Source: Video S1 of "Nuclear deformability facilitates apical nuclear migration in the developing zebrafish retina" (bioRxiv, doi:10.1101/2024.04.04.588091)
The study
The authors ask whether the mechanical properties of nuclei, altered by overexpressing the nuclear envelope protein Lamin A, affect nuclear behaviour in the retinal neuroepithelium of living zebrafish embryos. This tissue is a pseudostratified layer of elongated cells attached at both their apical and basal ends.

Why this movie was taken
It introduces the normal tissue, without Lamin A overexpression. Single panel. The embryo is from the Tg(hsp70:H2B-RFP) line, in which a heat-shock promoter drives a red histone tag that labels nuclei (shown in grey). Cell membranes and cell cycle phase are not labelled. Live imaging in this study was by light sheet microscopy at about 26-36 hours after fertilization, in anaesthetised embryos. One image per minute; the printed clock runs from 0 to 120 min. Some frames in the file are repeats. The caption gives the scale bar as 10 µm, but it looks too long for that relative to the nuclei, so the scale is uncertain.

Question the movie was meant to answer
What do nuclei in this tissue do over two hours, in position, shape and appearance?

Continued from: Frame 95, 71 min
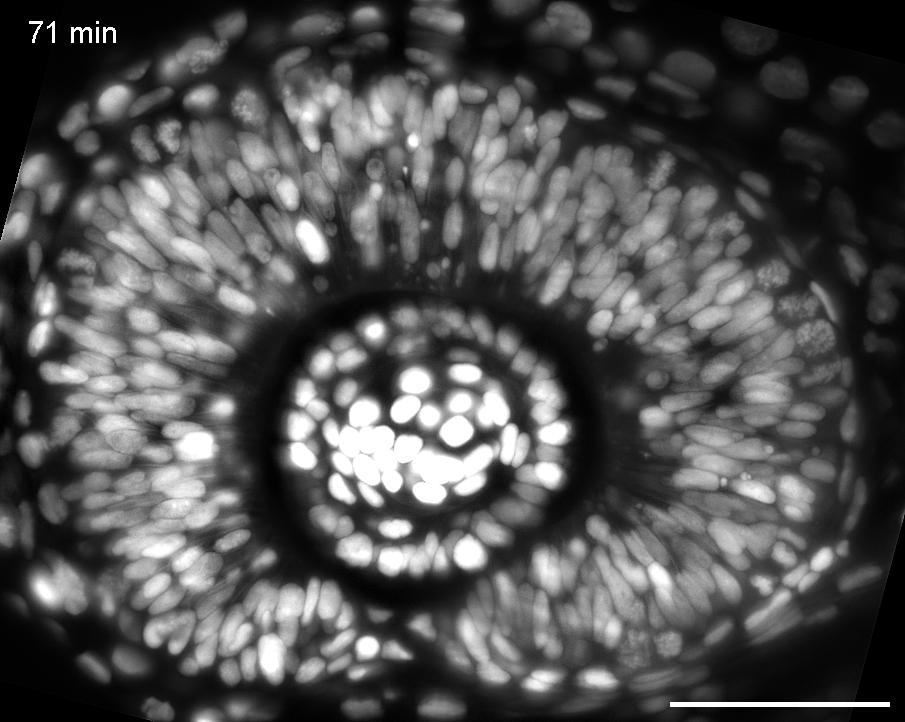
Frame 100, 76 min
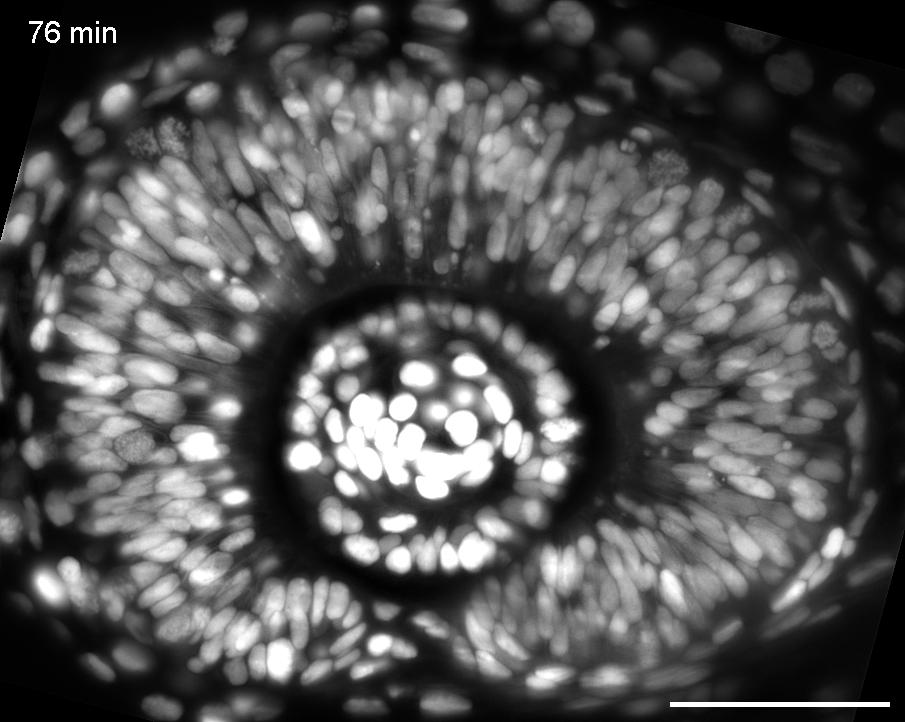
A lens epithelial cell beside the first flank of the retina is entering mitosis. Its nucleus is a smooth oval at 71 min, ragged from 72-73 min and coarsely clumped through 76 min, which fits chromosome condensation. No clear metaphase plate has formed yet.

Along the first flank, a progenitor holds its chromosomes in a plate spanning the space below the pigment layer from about 72-74 min through 76 min, probably waiting at metaphase. Beside it, the large rosette seen for many minutes shrinks at 72 min, becomes two-lobed at 73-74 min and is smooth by 75 min, which fits an anaphase viewed nearly end-on, although plane drift could contribute.

On the second flank, opposite the fissure, the two neighbouring condensing nuclei stay large and coarsely speckled, neither drawing apart nor smoothing, as expected of two separate cells in prophase or prometaphase.

Lower on that flank, midway between the apical edge and the basal nuclei, one nucleus is round and darker than its neighbours from about 72 min and finely speckled at 76 min. It may be a late G2 or prophase cell still below the apical surface; it makes no apical movement in this interval. The bright basal landmark nuclei keep their depth, so slow interphase drift still fits.

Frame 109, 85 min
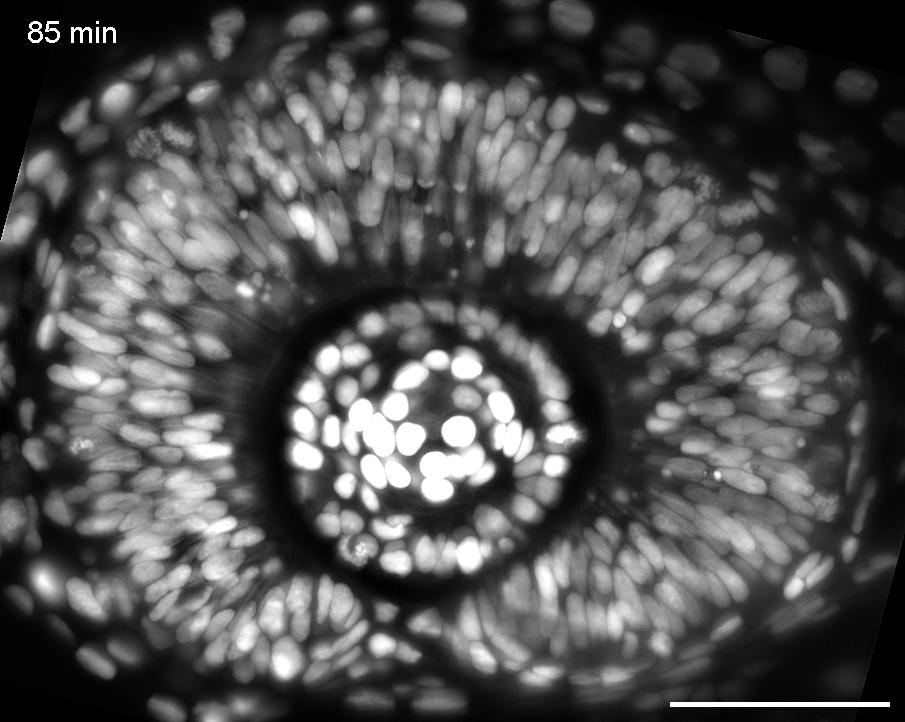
A second-flank nucleus appears to move to the apical surface as it enters mitosis, the best candidate for a directed run. Finely speckled and below the surface at 76 min, its chromatin is clumped by 77-78 min, then lies about 7-8 µm closer to the apical edge by 81 min, roughly 2 µm per minute, while the surrounding tissue shifts by well under 1 µm. It then stays apical, its small bright chromosomes inside a dim, tapering cell body, which fits released H2B-RFP. The chromatin changes shape abruptly at 78-79 min, so identity is probable. Actomyosin would be the expected driver.

Nearer the end of this flank opposite the fissure, an older plate separates into two sets at 84 min. On the first flank, one plate still waits, while another nucleus passes from a large rosette at 77-82 min to a plate by 85 min.

A lens epithelial cell close to the fissure enters mitosis in clear steps: smooth until about 79 min, speckled by 81-82 min, clumped at 83 min and small bright pieces within a dim cell body at 85 min. The lens cell condensed at 73 min stays in mitosis, as do the two apical neighbours on the second flank.

Several bright basal nuclei fade, indicating plane drift, which may also explain extra fragments beside a probable apoptotic body.

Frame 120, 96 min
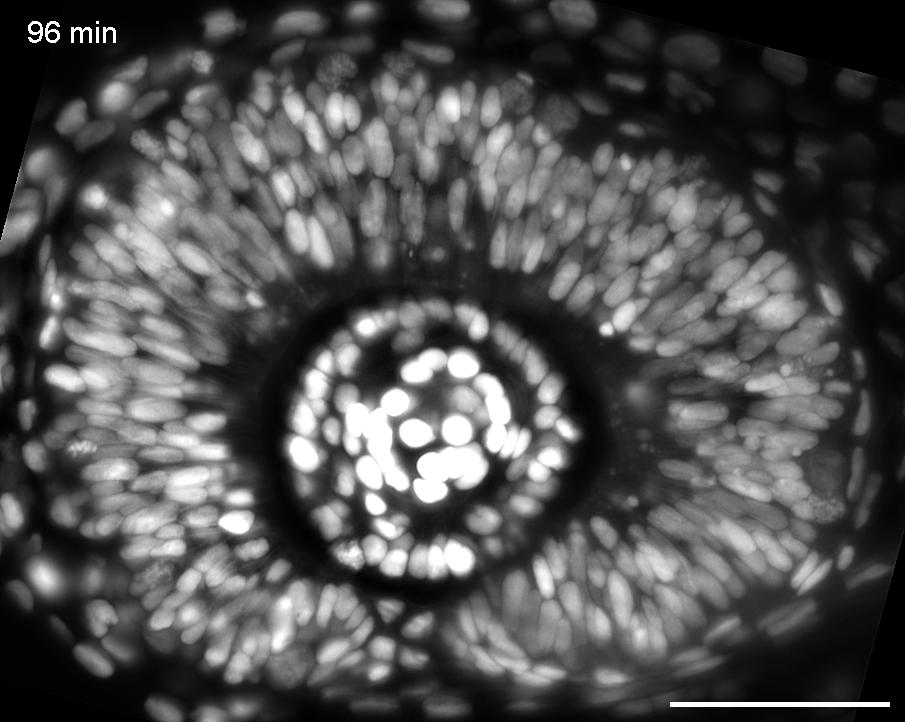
Several divisions fall within a few minutes. On the first flank, the long-held plate separates at 86-87 min after waiting about 14 minutes, and the plate that formed by 85 min separates at 87-88 min after only two or three. On the second flank, opposite the fissure, the more advanced of the two condensed neighbours gives two sets at 89 min. In each, the sisters lie roughly along the apical surface, so both daughters begin apically, and they are smoothing by about 93-95 min. Close timing in different places could be chance; nothing here shows that the cells are coupled.

The lens cell that condensed at 73 min also divides: its chromosomes stretch at 90 min and form two sets at 91 min, which become separate smooth nuclei by 96 min. The lens cell near the fissure aligns into a flat plate by 92-93 min and has not separated at 96 min.

The second-flank progenitor that arrived at the surface around 81 min forms a ragged plate from about 90 min and keeps it, and the remaining condensed neighbour aligns by 93-95 min.

The paired bright basal nuclei opposite the fissure remain elongated and at nearly the same depth for 11 minutes. Their persistence again fits slow interphase drift, in contrast with the mitotic cells.

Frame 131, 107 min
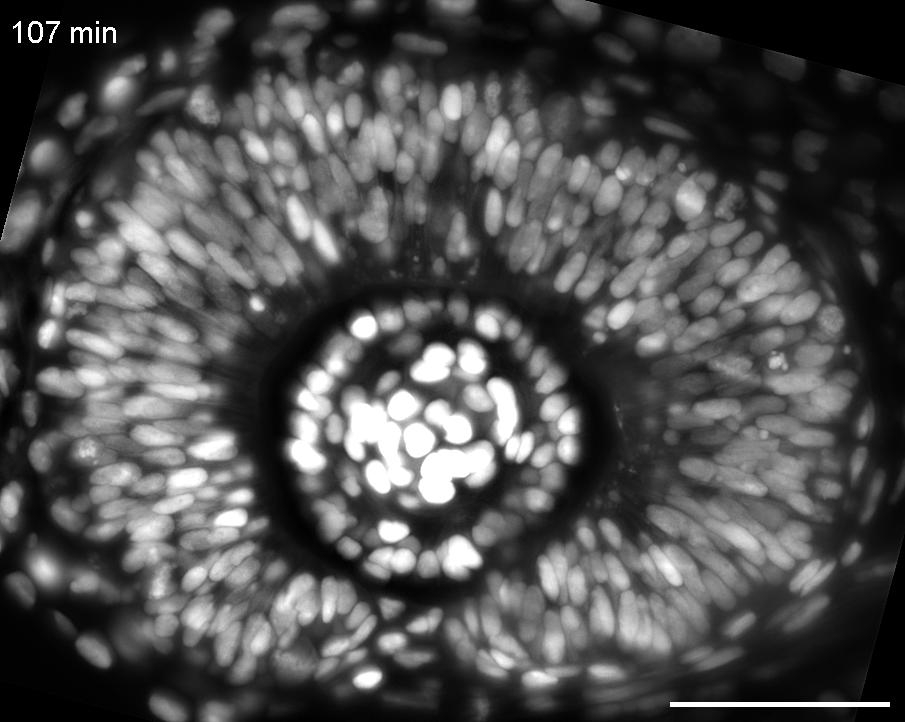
The lens epithelial cell near the choroid fissure divides. Its plate stretches at 97 min and gives two sets at 98 min, one brighter and one partly out of the section; the brighter is compact by 100 min and smooth by 103-107 min, which fits anaphase and then decondensation. On the second flank, opposite the fissure, the other of the two condensed neighbours separates at 97-98 min, about nine minutes after the first, and its daughters are smooth by about 103 min.

Lower on that flank, the progenitor that reached the surface around 81 min holds its chromosomes in a plate until 106 min, and the plate thickens at 107 min. It is still undivided after a wait of more than 15 minutes.

On the first flank, away from the fissure, a new apical nucleus condenses at 101-103 min, is a rosette to 106 min and begins to flatten into a plate by 107 min. Another apical nucleus opposite the fissure becomes clumped at 107 min, so mitotic entry continues.

On the first flank, partway through the epithelium, small intense pieces emerge and form a cluster by 107 min, probably apoptotic chromatin, though drift may contribute. The bright basal nuclei stay elongated near the basal zone; one of the pair may have slipped slightly apically past its neighbour, consistent with slow passive drift.

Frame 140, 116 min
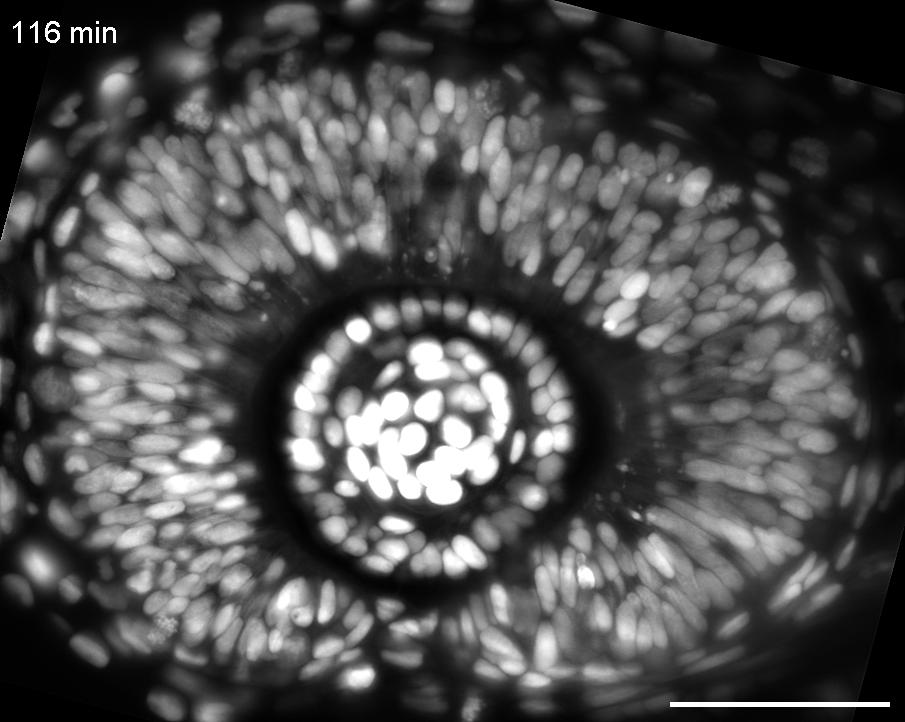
The second-flank progenitor that came to the apical surface around 81 min divides. Its plate breaks up at 108 min and two sets lie along the surface at 109-110 min, about 6 µm apart; they round up and smooth by 113-116 min. After waiting at the plate for about 17 minutes, its sisters part within about two, and both daughters begin apically.

On the first flank, away from the fissure, another apical progenitor keeps its chromosomes in a plate from 108 to 116 min without separating. Opposite the fissure, the apical nucleus that clumped at 107 min stays coarse and unaligned, while interphase nuclei beneath remain elongated and crowded.

The intense cluster seen at 107 min fades by about 111-113 min. Neighbouring cells may be clearing apoptotic debris, but it could simply have drifted out of section, so progressive breakup is not established. Bright pieces appear among nuclei beside the fissure from 113 min and others near the basal surface by 115-116 min, probably dying-cell fragments too.

The paired bright basal nuclei opposite the fissure hold their depth, so the slight apical slip noted at 107 min has not become a run.

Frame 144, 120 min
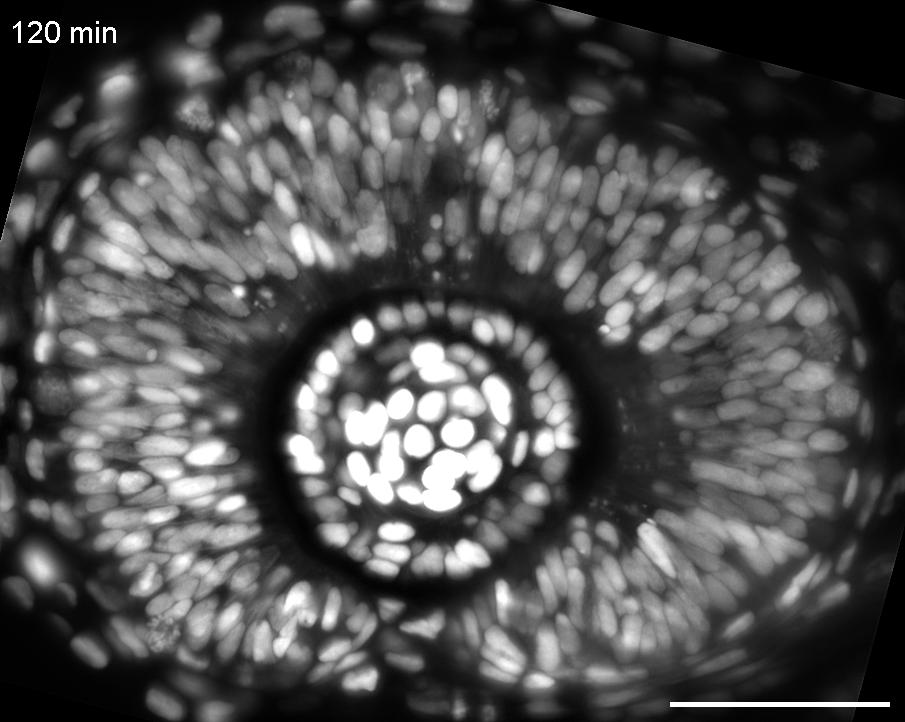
The movie ends with one more division. On the first flank, away from the fissure, the plate held since 108 min broadens at 118 min and is two sets at 119 min, about 8 µm apart at 120 min and lying roughly along the apical surface. Ten minutes of waiting again ends in separation within about two minutes. Opposite the fissure, another clumped apical nucleus remains unaligned. Low on the second flank, near the outer edge, chromatin opens into a clear rosette at 118-120 min, and outside the retina a faintly speckled nucleus also becomes clumped, probably condensing for mitosis.

Most progenitors keep elongated interphase nuclei at staggered depths. The paired bright basal nuclei opposite the fissure stay basal to 120 min, which fits the slow drift expected of interphase, though a drifting plane limits tracking.

Near the fissure, a bright nucleus curves around a small, ring-like body for all four minutes. This body is probably a dying-cell remnant, perhaps engulfed by the neighbour, and the curve again suggests that normal nuclei yield to nearby objects. Round bodies and bright pieces appear near the basal zone, probably apoptotic debris, while the piece on the other side of the fissure is lost by 118 min; plane drift may explain both.

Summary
The retinal neuroepithelium is a crowded, proliferating sheet in which each progenitor spans the tissue while its nucleus occupies one of many depths. H2B-RFP shows elongated interphase nuclei packed at staggered depths from 0 to 120 min, with a nearly nucleus-free basal zone. Most interphase nuclei that could be followed drifted little; a bright basal pair opposite the fissure held its depth late in the movie.

Progenitors entered mitosis asynchronously and divided at the apical edge throughout. At least a dozen divisions show both sister sets, at about 4, 14, 35, 40, 48, 57, 67, 84, 86, 88, 89, 98, 109 and 119 min. Plates lasted from a few minutes to about 20, but sisters always parted within one to three minutes, most of them roughly along the apical surface; spindle microtubules presumably drove this. Lens epithelial cells divided at about 6, 91 and 98 min, and cells outside the retina at about 14 and 64 min. Compact bodies within the retina probably came from dying cells. The optical plane jumped only at 14 min; gradual drift limited tracking elsewhere.

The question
The movie answers partly. Appearance is clearest: nuclei are smooth in interphase, coarse and clumped in early mitosis, aligned in plates, split, then smooth again within about five to seven minutes. Shape is fairly clear: interphase nuclei stay mostly elongated along the apicobasal axis, nuclei round up as they enter mitosis, and a few interphase nuclei bend around neighbours (26-36, 116-120 min). Position is partly answered. Apical mitoses fit interkinetic nuclear migration and slow drift fits interphase. Two condensing nuclei probably ran apically: one by about 9 µm at 41-47 min, the other by 7-8 µm at 77-81 min, about 2 µm per minute, before dividing at the surface at 109 min. Identity in both is probable, not certain. Earlier work found persistent apical movement only before mitosis, lasting 5-30 min (PMC2791877). Without a cell cycle marker, G1, S and G2 cannot be separated.

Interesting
1. A bright interphase nucleus curved around a mitotic neighbour that later divided (26-36 min), and another around a small round body (116-120 min). Normal nuclei may be soft enough to yield to local pressure. Moderately sure of the shape, unsure of the cause. Membrane labelling, 3D segmentation and ablation of the neighbour would test whether the shape recovers.

2. Small bright specks near the basal zone were somewhat more numerous late: about 19 per frame at 90-120 min against about 12 at 0-55 min in this section. They could be apoptotic debris collecting basally or being engulfed, from normal death, heat shock or light exposure. Fairly sure they are present; unsure the tissue total rose, since the plane drifted. Annexin V or caspase reporters, with unheated and briefly imaged controls, would help.

3. Lens fibre nuclei are brighter in H2B-RFP than most retinal nuclei throughout; many saturate the display, so the ratio is unknown. Non-dividing cells may retain histone that progenitors dilute by division, or heat-shock induction or chromatin packing may differ. Sure of the difference, guessing the cause. A pulse-chase with photoconvertible H2B, plus a DNA dye, would separate these.

